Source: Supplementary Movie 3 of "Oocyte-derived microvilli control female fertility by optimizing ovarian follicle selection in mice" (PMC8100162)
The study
The authors use mice with fluorescently outlined cell membranes and high-resolution live imaging to examine oocyte-derived microvilli (Oo-Mvi), thin projections from the oocyte surface into the zona pellucida (egg coat), and ask what they do in the follicle.

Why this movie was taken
It is part of the basic description of Oo-Mvi in living cells. The oocyte comes from a Gdf9-Cre;mTmG female, in which oocytes carry membrane-localised GFP. Oocytes were denuded (surrounding cells removed), at germinal vesicle stage, and kept at 37 °C and 5% CO2 on a spinning-disc confocal. Only the GFP signal is shown, in greyscale; in these frames signal is bright on a dark background, although the legend calls it inverted to black/white. It is a single panel. The authors describe Oo-Mvi as a slender handle with a vesicle at the tip; the red arrowhead marks a head vesicle to watch. The printed clock runs from 0 to 50 min; the methods give a typical interval of 10 min. Scale bar 5 µm.

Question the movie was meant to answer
How do Oo-Mvi and their head vesicles behave over time on a living oocyte?

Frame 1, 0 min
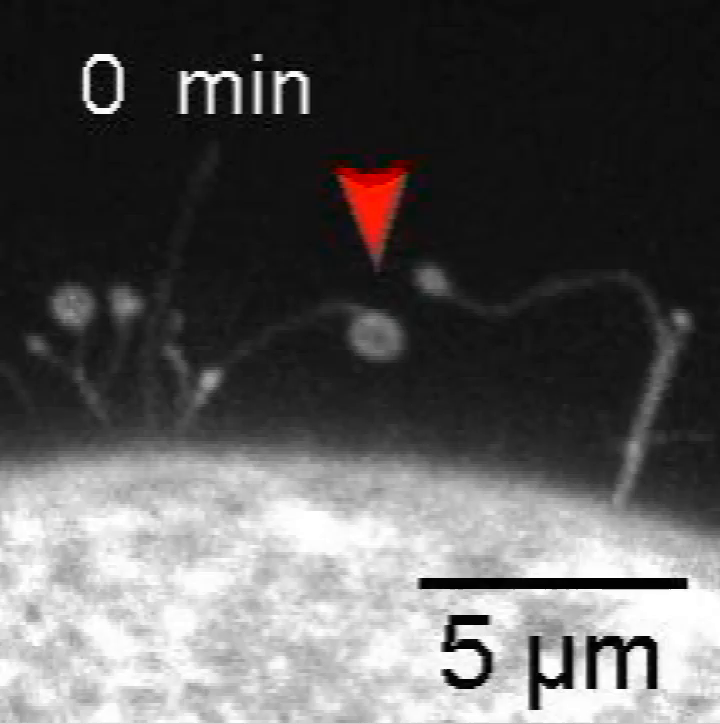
This is the surface of a fully grown mouse oocyte, still at the germinal vesicle stage, bearing microvilli that reach into the space occupied by its zona pellucida, which is unlabelled and so looks dark. In a follicle, granulosa cells send projections inward through this coat to bring the oocyte nutrients and signals (PMC11142639), while the oocyte sends out growth factors such as GDF9. Microvilli generally are actin-cored folds of plasma membrane, and these could enlarge the surface available for that exchange. Denuding has removed the granulosa cell bodies, so the movie tests what the projections and their head vesicles do when only the oocyte's own membrane is labelled.

At the start, the oocyte already bears several Oo-Mvi. The marked vesicle, about 1 µm across, sits at the end of a thin, arched handle and has a slightly brighter rim, as expected of a membrane-bounded compartment. Smaller heads nearby, about 0.5–0.8 µm, may be different sizes or stages, or partly out of focus. Another Oo-Mvi rises straight for about 3 µm to a bend, beyond which a much fainter handle curves to a small head, perhaps steered by the zona matrix. A second small knob sits at the bend, so this could instead be a thick Oo-Mvi with its own head and a thin one running alongside it. Membrane GFP cannot show cargo, and one frame cannot tell whether heads are growing, stable or about to be released.

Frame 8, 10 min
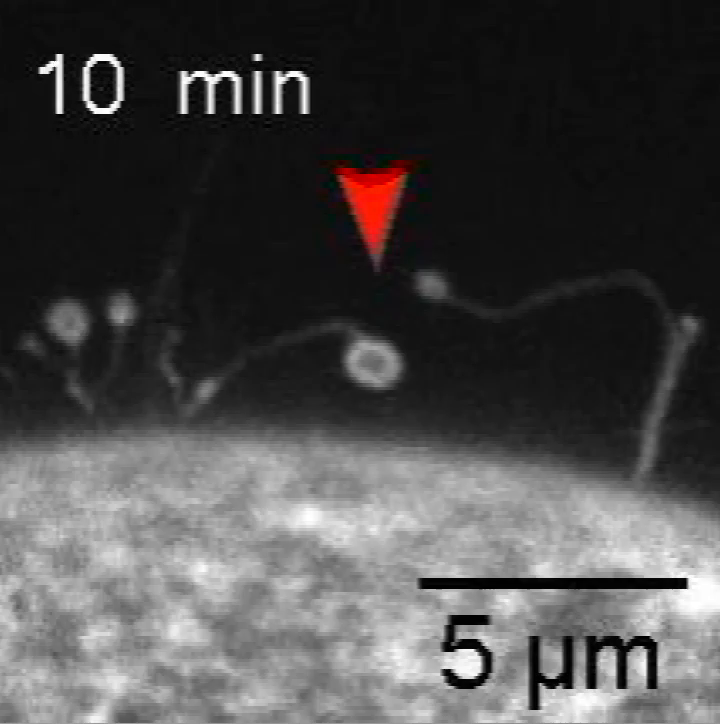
The oocyte keeps its Oo-Mvi over these 10 minutes, and the marked head stays attached while it shifts about half a micrometre toward the cell. Its diameter is nearly unchanged, at about 1 µm, but its membrane signal rises by roughly a third and a bright rim now encloses a clearly darker lumen. The largest neighbouring head stays equally bright, so the gain belongs to the marked Oo-Mvi. This strengthens the reading of a membrane-bound vesicle, although the end of its handle brightens too, so better focus on this tip explains it most simply and it need not mean filling or added membrane.

The long bent projection keeps its distal curve and small head almost in place, while the oocyte surface comes about 0.3 µm closer and the straight segment showing above it shortens. The oocyte itself is probably broadening beneath its projections: in the study's wider view of this same cell (Supplementary Movie 2), its outline grows by about 3% in radius over this interval, and heads on opposite flanks move about 2–3% farther apart while remaining in view. Swelling or flattening of the cell would do this and would narrow the space around the heads. A small change of optical section may add to the apparent approach, and retraction at the base is not needed to explain it. The cell interior also dims, but across the whole cell, which fits bleaching. No head is seen to detach.

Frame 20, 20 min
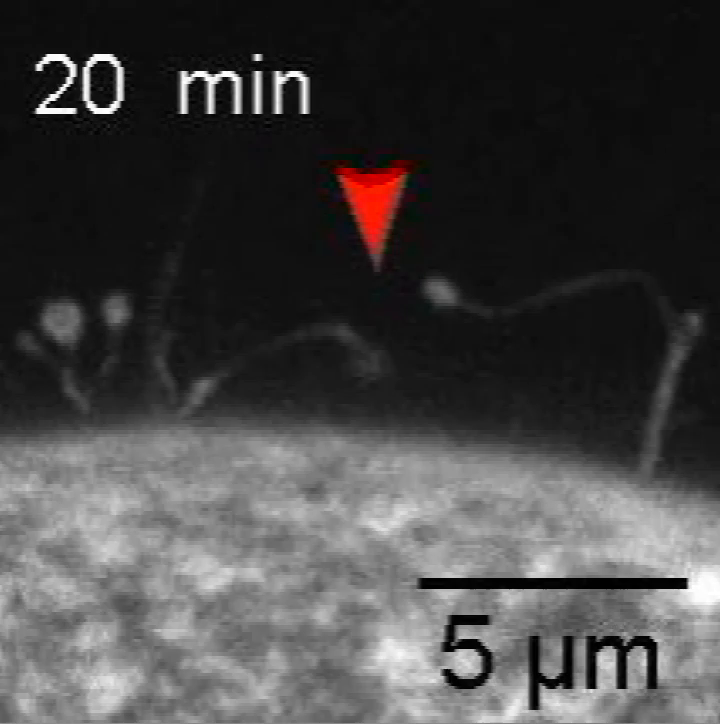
The oocyte has lost the marked head vesicle from the end of its Oo-Mvi within this 10-minute interval, while the handle survives. The arched handle keeps its course, but where the bright-rimmed vesicle sat there is now only a faint, slightly thickened and ragged end bending toward the cell. The vesicle probably broke down, which would empty its contents into the zona space close to where granulosa cell projections would reach in a follicle. The remnant holds only about a sixth of the membrane signal the head had, whereas the largest neighbouring head keeps about nine-tenths of its own. Most of the head's membrane has therefore dispersed, been taken away or left the optical section, rather than simply folding down onto the handle. Pinching off that leaves a torn stump is also possible, though no free vesicle is seen nearby.

The vesicle could instead have swung out of the optical section. However, the neighbouring heads and the long bent Oo-Mvi remain visible in nearly the same places, so a general focus shift or bleaching cannot easily explain losing one head. The loss is therefore local to this vesicle, and the release step itself fell between frames.

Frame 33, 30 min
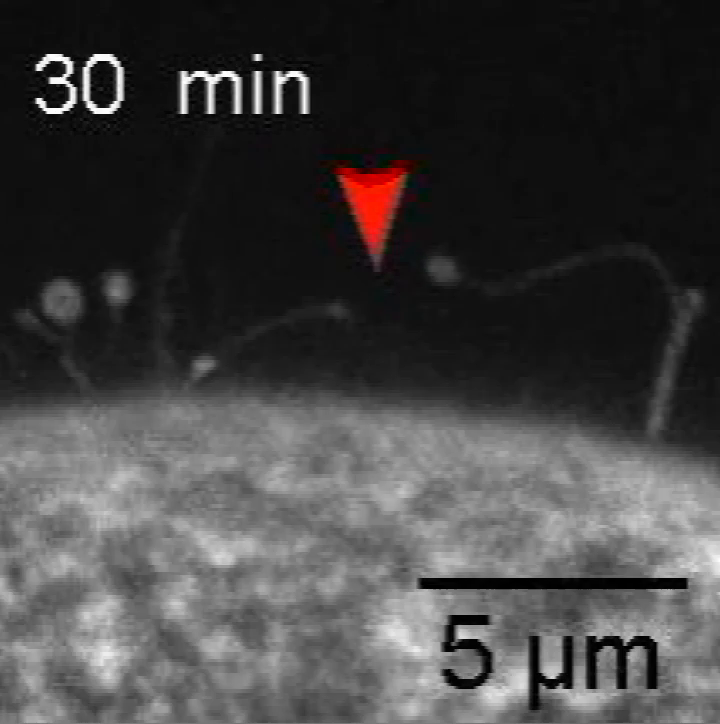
The oocyte does not restore the marked vesicle, and it now also loses the remnant: the ragged end that hung toward the cell is gone, and the arched handle stops in a small blunt tip close to where the head had been attached. The handle itself has not shortened; it still spans almost 3 µm from its basal thickening to its tip. The absence at a second time point strengthens the case for real loss over a brief swing out of focus. The leftover membrane was probably drawn back into the handle or shed, though this thin, dim end could also have left the optical section.

Near the handle's base, an elongated thickening has become a compact, brighter bead. Membrane returning from the tip could collect there, or a new swelling could be forming; one frame cannot decide.

Neighbouring Oo-Mvi keep their heads, and one head now shows a bright rim around a darker centre. They shift outward together with the oocyte surface by about half a micrometre, so this is mostly whole-cell drift, not growth.

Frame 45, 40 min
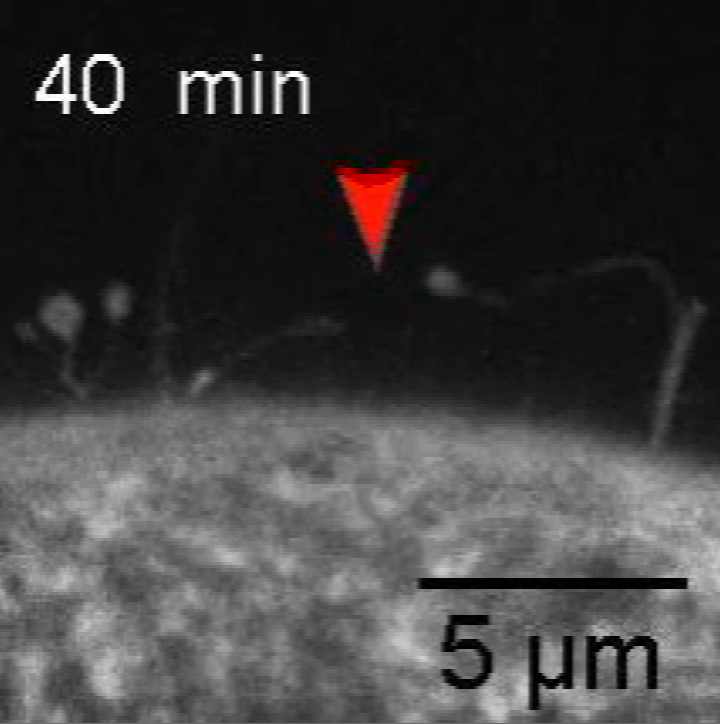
The oocyte does not rebuild the lost head on the marked Oo-Mvi. Twenty minutes after the loss was first seen, the bare handle still arches over the surface and ends in a faint, blunt tip, with no new swelling. Losing the vesicle therefore does not make the handle collapse quickly; its core, presumably actin, and the surrounding zona matrix probably hold it in place. A third frame without the head makes a brief swing out of focus still less likely, but cannot tell rupture from intact release.

The bead near the handle's base is elongated and dimmer again, so it was probably a change of shape or focus, which weakens my earlier suggestion of returning membrane or a new vesicle.

Neighbouring Oo-Mvi keep their heads, so release is not synchronised across the surface. They move with the oocyte surface by about 0.2–0.3 µm, reversing the earlier drift. The rimmed head now looks more uniform and the long handle fainter midway, most simply through slight defocus.

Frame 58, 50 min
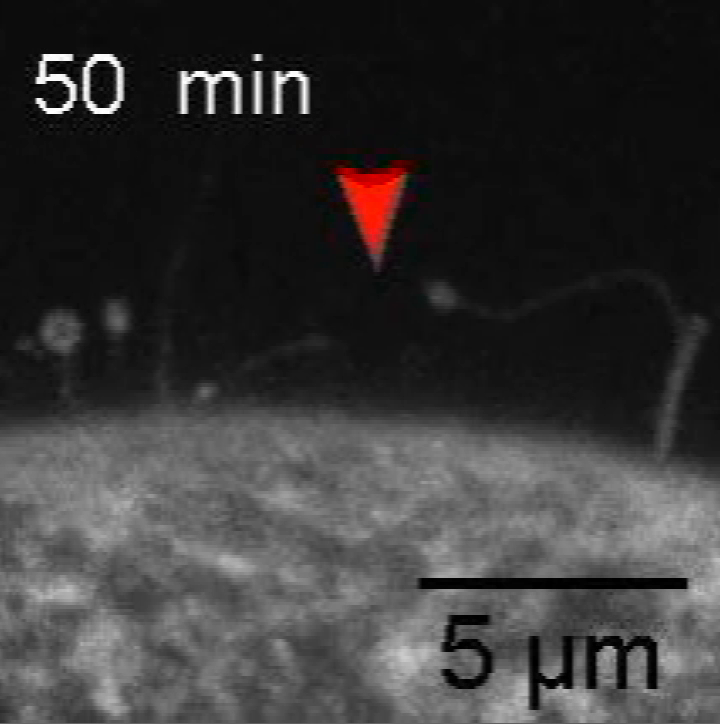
The oocyte ends the movie with the marked Oo-Mvi still headless. Thirty minutes after the loss was first seen, its handle still arches over the surface, with a faint, slightly thickened tip and no new vesicle. Replacing a head therefore takes longer than this, if it happens at all. The handle's lower part is now barely visible, but bleaching has reduced membrane signal across the cell and the neighbouring Oo-Mvi since the start, so this need not mean thinning; it may also have left the optical section.

The neighbouring Oo-Mvi keep their heads, and the largest again shows a bright rim around a darker interior. Its uniform look at 40 min was therefore probably defocus, and it seems to be a hollow, membrane-bound vesicle that has lasted throughout, with a steady diameter of about 0.8 µm. The long bent handle is continuous again, so it probably never broke. These structures sink with the oocyte surface by about 0.3 µm, which is drift rather than retraction.

This one head was thus lost abruptly from a handle that stayed in place, while its neighbours kept theirs. Breakdown at the tip remains my favoured explanation, but ten-minute sampling and membrane GFP alone cannot show the release step or any cargo.

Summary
The mouse oocyte bears Oo-Mvi that reach toward its zona pellucida, each a thin membrane handle that often carries a head vesicle. In the follicle, these probably bring oocyte membrane, and perhaps secreted factors, closer to granulosa cells; later work from the field links Oo-Mvi to the release of oocyte-secreted factors (PMC9870914). Membrane GFP shows their shape but not their cargo.

At 0 and 10 min, the marked Oo-Mvi carries a head about 1 µm across, and at 10 min it is brighter, with a rim around a darker lumen. By 20 min the head is gone, leaving a faint, ragged end with about a sixth of its membrane signal. By 30 min this remnant has also disappeared, and the handle ends close to where the head had been attached. The handle persists, unshortened but fainter, to 50 min without a new head. Neighbouring heads and the long bent Oo-Mvi remain throughout.

The loss is therefore local. The ragged remnant fits breakdown of the vesicle, which is also how the authors describe it, but most of the membrane is unaccounted for, so release with a stump left behind is not excluded.

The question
The movie answers this partly. Head vesicles can persist for at least 50 min, as neighbours do, or disappear within one 10-min interval, as the marked one does. Its handle outlasts it by at least 30 min. The 0 and 10 min frames show the attached head, the 20 min frame its loss and remnant, and the 30–50 min frames a surviving handle with no replacement.

Repeated absence beside visible neighbours makes simple defocus unlikely. Gradual bleaching lowers all signals but cannot remove one head. However, the movie does not show the release step, where the contents went, or how a head forms. It records one loss in one oocyte, so it gives no rate.

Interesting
First, heads on the same oocyte have different fates: the marked one, about 1 µm across, disappears while a neighbour of about 0.8 µm, also rimmed, persists at constant size. Size, maturity or membrane tension could matter. Confidence is low, with one event. Fast three-dimensional imaging of many heads, with a luminal dye or cargo reporter, would test this and separate rupture from shedding.

Second, the oocyte surface approaches the neighbouring heads by roughly 0.9 µm between 0 and 30 min, mostly in the first 10. In the wider view of the same oocyte (Supplementary Movie 2), its outline widens by about 5% in this time and heads on opposite flanks move 4–5% apart. The cell is probably swelling or flattening under the imaging conditions, and the marked head is lost during this widening. Whether the squeeze contributed is a guess. I am fairly sure of the widening, less of its cause; z-stacks measuring volume, with the zona labelled, would separate swelling from flattening.

Third, some Oo-Mvi may be compound. A bead stays near the base of the marked handle, changing shape, and a small knob sits where the long Oo-Mvi bends from a bright shaft into a much fainter handle. Either could be a second head, a branch or two Oo-Mvi running together. Confidence is low; super-resolution membrane and actin imaging could distinguish these.

